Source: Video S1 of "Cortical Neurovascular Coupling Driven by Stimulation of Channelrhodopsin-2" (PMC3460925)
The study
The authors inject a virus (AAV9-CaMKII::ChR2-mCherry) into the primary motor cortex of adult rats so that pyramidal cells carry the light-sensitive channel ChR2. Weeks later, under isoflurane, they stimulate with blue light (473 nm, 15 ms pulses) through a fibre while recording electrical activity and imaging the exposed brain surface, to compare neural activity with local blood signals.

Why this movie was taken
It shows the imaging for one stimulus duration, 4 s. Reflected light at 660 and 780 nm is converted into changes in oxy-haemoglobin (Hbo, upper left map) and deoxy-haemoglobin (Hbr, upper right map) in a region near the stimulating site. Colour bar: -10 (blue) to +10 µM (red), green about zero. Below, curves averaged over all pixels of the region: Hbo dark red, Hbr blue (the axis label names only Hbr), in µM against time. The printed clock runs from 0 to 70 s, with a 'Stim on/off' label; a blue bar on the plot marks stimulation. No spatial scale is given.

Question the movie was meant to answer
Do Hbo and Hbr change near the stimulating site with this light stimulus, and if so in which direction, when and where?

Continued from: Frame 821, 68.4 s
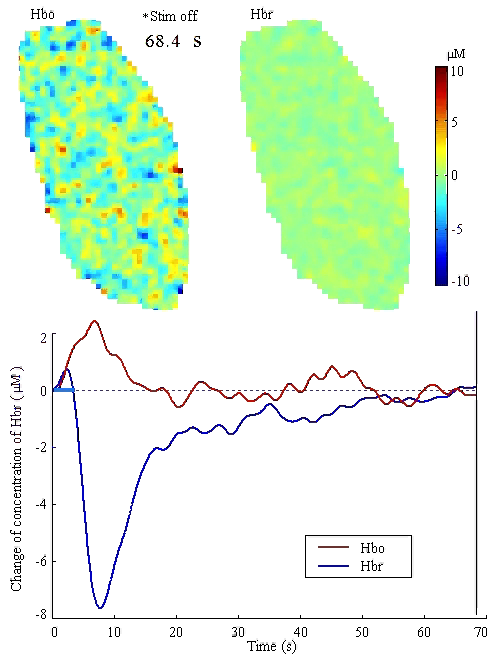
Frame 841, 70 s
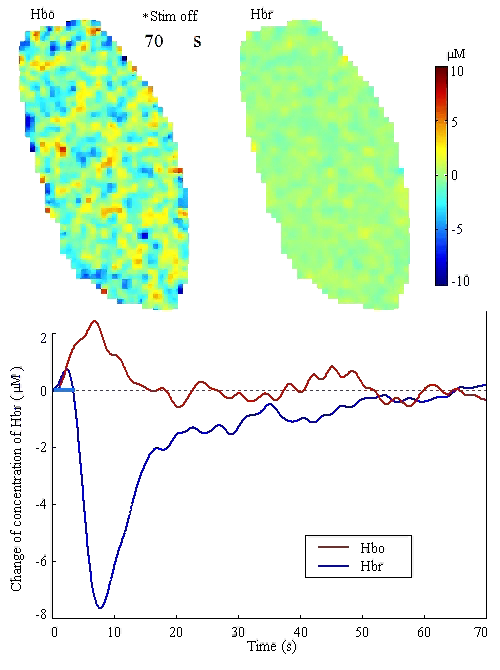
The stimulated cortex ends the recording close to its starting oxygenation, with a slight tilt toward deoxygenated blood about 66 s after the light ended. Averaged Hbo slips from about -0.2 to -0.35 µM, while Hbr at the former focus edges from 0.1 to 0.2 µM. This opposite shift would fit slightly lower arterial inflow, but both changes are within the size of earlier unstimulated swings. Hbr remains even across the cortex, so it is not a late local response to the light. The Hbr deficit is gone, though the record stops too soon to show whether Hbr settles at zero.

The early Hbr rise of about 0.75 µM still needs caution, because Hbr later fell by a similar 0.6 µM between 35 and 39 s without light. The two differ in place, however. The early rise was focal, strongest in the flank tissue that later lost most Hbr and small along the opposite edge, whereas the later fall was region-wide and largest in the lower flank. Place and timing therefore suit an evoked event, early oxygen use or a gain in blood volume, although one trial does not establish an initial dip. The washout to -7.6 µM at the focus far exceeds these fluctuations and remains the secure response.

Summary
In rat motor cortex, blue light opens ChR2 in pyramidal neurons. Their firing, not recorded here, probably relaxes arterioles through signals from neurons, interneurons and astrocytes, so blood supply overtakes oxygen use. During the 4 s of light, Hbr rises first, to about 0.75 µM near 2.3 s in the middle of one flank, while Hbo lags and then overtakes it. Washout starts in the lower part of that flank by about 2.7 s and then becomes deepest in its middle, where Hbr crosses zero at about 3.4 s and reaches -7.6 µM at 7.7 s. Averaged Hbo crests near 2.4 µM at 6.8 s, and mapped Hbr averages about -4.2 µM at 7.2 s. These extremes come after the light ends, as expected if vessel relaxation and blood transit lag firing. The lower flank recovers first. The focus shrinks in place and loses its sharp centre by 17-18 s, but a faint deficit stays on that flank until about 50 s. Averaged Hbo reaches baseline near 16 s. Later region-wide swings are probably spontaneous vasomotion, drift or noise.

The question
Yes: Hbo rises modestly and Hbr, after a small early rise, falls strongly. The change begins during the light, peaks at 7-8 s and largely subsides by 17-23 s. Hbr loss is strongest in the middle of one flank (9.4 s frame); Hbo gain favours that flank but is noisy. The 0 s frame gives the reference, and the 37.5, 61.2 and 70 s frames show the local deficit fading without a returning focus. The Hbo curve agrees with the mean of its map, but the Hbr curve matches only the focus, about the most negative 2% of mapped tissue, so the two curves should not be added to judge blood volume. Even on the maps total haemoglobin falls to about -2 µM, so absolute sizes remain uncertain. The movie marks neither fibre nor scale, shows one duration and has no ChR2-free control, so it cannot prove neurons caused the response. Light alone dilates arterioles in ChR2-free mice, but not under isoflurane (PMC5290324), which makes that cause less likely here.

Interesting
1. Hbr rises before Hbo during the light, most in the flank tissue that later loses most Hbr. This could be early oxygen use by firing neurons or a gain in blood volume. Confidence is moderate that it is local, low for its cause, because later unstimulated, region-wide swings are similar in size. Repeated trials with an oxygen electrode, and light in ChR2-free animals, would test it.

2. The Hbr deficit outlasts the Hbo surplus by tens of seconds and stays on the responding flank until about 50 s. Uniform drift cannot explain that pattern; slow venous clearance or reduced oxygen use could. The lag and its place are clear, its cause is not. Laser Doppler flow, tissue oxygen and no-light recordings would separate these.

3. Washout and Hbo gain start in the lower flank, but the deepest Hbr loss settles higher up, turns last and stays in place. The supply rise may spread along the flank, or Hbr loss may mark draining venules and Hbo gain feeding arterioles. Confidence is good for the fixed focus, moderate for the sequence, low for its explanation. Vessel-resolved imaging while moving the fibre would show whether the focus follows the neurons or the vessels.

